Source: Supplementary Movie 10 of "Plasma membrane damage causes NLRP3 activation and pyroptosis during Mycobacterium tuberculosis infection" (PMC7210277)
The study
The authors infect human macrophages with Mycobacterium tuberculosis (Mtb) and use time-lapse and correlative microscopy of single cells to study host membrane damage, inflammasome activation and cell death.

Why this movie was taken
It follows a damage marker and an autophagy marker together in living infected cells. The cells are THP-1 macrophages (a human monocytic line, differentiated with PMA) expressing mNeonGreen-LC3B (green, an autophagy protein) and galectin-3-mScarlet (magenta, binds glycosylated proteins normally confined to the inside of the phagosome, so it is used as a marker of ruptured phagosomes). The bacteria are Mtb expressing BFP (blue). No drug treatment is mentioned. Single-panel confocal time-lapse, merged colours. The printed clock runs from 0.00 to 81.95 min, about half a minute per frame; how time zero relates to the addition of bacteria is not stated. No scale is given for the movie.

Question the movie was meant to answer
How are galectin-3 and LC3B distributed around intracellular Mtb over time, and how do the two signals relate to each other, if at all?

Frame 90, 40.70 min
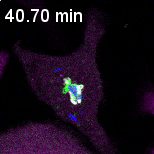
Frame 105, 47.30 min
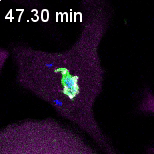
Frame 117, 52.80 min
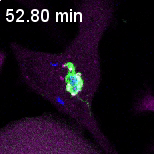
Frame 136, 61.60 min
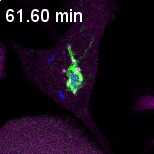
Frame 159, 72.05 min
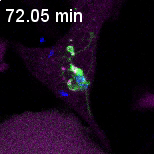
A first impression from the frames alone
Thin, branching LC3B tubules without detectable galectin-3 leave the ruptured phagosome. Frames: after none was evident, a thin LC3B thread with a brighter tip is present at 51.15 min, is about as long as the compartment by 52.80 min, is joined by a second at 53.35 min, looks forked at 55.55 min, and has mostly faded by 60.50 min, when another runs toward the extension. No galectin-3 stands out on them, although their source carries both markers. The background does not predict tubulation. Knowledge: LC3B tubules negative for galectin-8 have been reported around Mtb in other human macrophages, and damaged lysosomes can tubulate through LRRK2-JIP4. Inference: motors draw LC3-marked membrane from glycan-poor or resealed regions, for repair, recycling or membrane supply. The live, double-reporter view of tubules growing after a timed rupture is the valuable part.

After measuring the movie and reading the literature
Thin autophagy-marked tubules leave a ruptured tuberculosis compartment
In one human macrophage, about 19 minutes after one tuberculosis-containing compartment burst, thin branching threads of the autophagy protein LC3B grew from it with much less of the damage marker galectin-3 than a thick tail of the same compartment; a companion 2020 study had already described such tubules with a related marker.

Not tested here: motors, microtubules, membrane identity, function, and repetition, because no other supplied movie carries LC3B. Everything below is one compartment in one cell.

When the large Mtb compartment ruptures, galectin-3 floods it within a frame (frame 71) and LC3B follows within about four minutes. About 19 minutes after rupture a thin LC3B thread appears at its lower end. It lengthens from 9 to 27 pixels (about 3 to 9 um by the Fig. 4f bar), kinks, is joined by a second and forks. Another later grows from the tail toward the broad extension and outlasts the reader's window; lower threads return around frames 138-144. Sixteen of 21 traces are continuous with the compartment by a lenient test; five are not, and a lone punctum precedes the first thread.

Compression writes dotted red along thin green lines, so I integrated over bands. Threads have a red/green ratio of 0.08, against 0.29 in the thick extensions; 19 of 20 traces fall below the thick-tail prediction, one reaches it and two more are raised. Synthetic threads returned their red in order, but they were brighter than the real ones. So the deficit is real, while a residue of up to about a third of the tail ratio cannot be excluded: 'depleted', not 'absent'.

The best reading is that the LC3-coated compartment tubulates. Motor pulling fits shape and speed but is inference; resealed or glycan-poor origin, repair and LRRK2-JIP4 are untested. Inward arrival of LC3 membrane is the main rival, and outward lengthening argues against it.

The source paper uses the movie only for LC3B recruitment after galectin-3. Fig. 4f stops 13 minutes after rupture, before the threads, and the text, supplement and reviews I searched do not mention tubules. None of five other movies, sampled, showed threads, but they lack LC3B.

The biology is in print. PMC7710011 describes transient thin tubules from LC3B compartments in Mtb-infected human macrophages, LC3B-positive but galectin-8-negative, and cites this source paper as showing galectin-3 before autophagosome formation and tubulation. Branching LC3 tubules are known for S. aureus and LC3 tubules for damaged lysosomes. What is left is a galectin-3 version in one THP-1 cell with half-minute timing, and a tail-versus-thread contrast that needs more cells.

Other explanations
1. Separate LC3 structures passing or fusing inward. For: lone punctum at frame 112; interruptions in 5 of 21 traces; PMC11939036 shows endolysosomes fusing with LC3 compartments; single plane. Against: base contact and outward lengthening at 113-118. About 15%.
2. Threads carry Gal-3 in proportion but too dim. For: frame 114 matches the tail ratio, 113 and 136 are raised; tail green is clipped in 1-11% of pixels, which inflates the tail ratio; the two left-spike traces have 0.22-0.25. Against: 19 of 20 traces below prediction; the dim tail end is no lower (0.31-0.69). Full proportion about 7%; a residue up to about a third of the tail ratio is not excluded.
3. Compression or bleed-through artefact. For: dotted raw red along threads. Against: green threads persist and change shape over many distinct frames. About 1%.
4. LC3 on cytoskeleton or aggregate rather than membrane. Untested without EM or membrane marker; about 5%.

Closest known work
Nearest: PMC7710011 (opened). Mtb in human iPSC macrophages, live GFP-LC3B with RFP-Gal8; Gal8 about 15 min before LC3B; 'thinner and transient tubules'; tubules 'LC3B-positive but Gal8 negative'. It cites this source paper as 'showing Gal3 recruitment prior to autophagosome formation and tubulation', so tubulation here was already noticed in print. Left over: Gal-3 rather than Gal8, THP-1 cells, half-minute timing, and the thick-tail comparison.
PMC11939036 (opened): Gal-3 mostly in the lumen of LC3 compartments, some of which lack Gal-3; endolysosomes fuse in. No thin-tubule Gal-3 measure in passages read.
PMC11731705 (opened): THP-1 GFP-LC3 tubulovesicular structures live; Gal-3 in fixed cells.
PMC10561555 (opened): LC3A tubules on sterile damaged lysosomes.
PMC5632962 (opened): S. aureus branching LC3/Rab7 tubules, nocodazole and kinesin-1 dependence.
PMC12459091 (opened): LRRK2-JIP4 lysosome tubulation; mechanism lead only.

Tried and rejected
An automatic mask merged thick tail with threads and gave a red excess of 24; replaced by hand-anchored ridge traces. Raw red pixels were rejected because of dotted chroma leakage; band integrals were used instead. The compartment body saturates and was not used as reference; 34-38% of its bright LC3 area had bright Gal-3 at frames 113, 117, 119 and 121, and its lower end near the thread roots averaged 118-138 red. Left-hand traces show a blue deficit of 11-15, because a bacterium lies in their flank band; blue was ignored there. An attachment script failed and was rerun. My earlier claim that one third of the tail's Gal-3 would have been detected was withdrawn: the injected threads were brighter than the real ones.

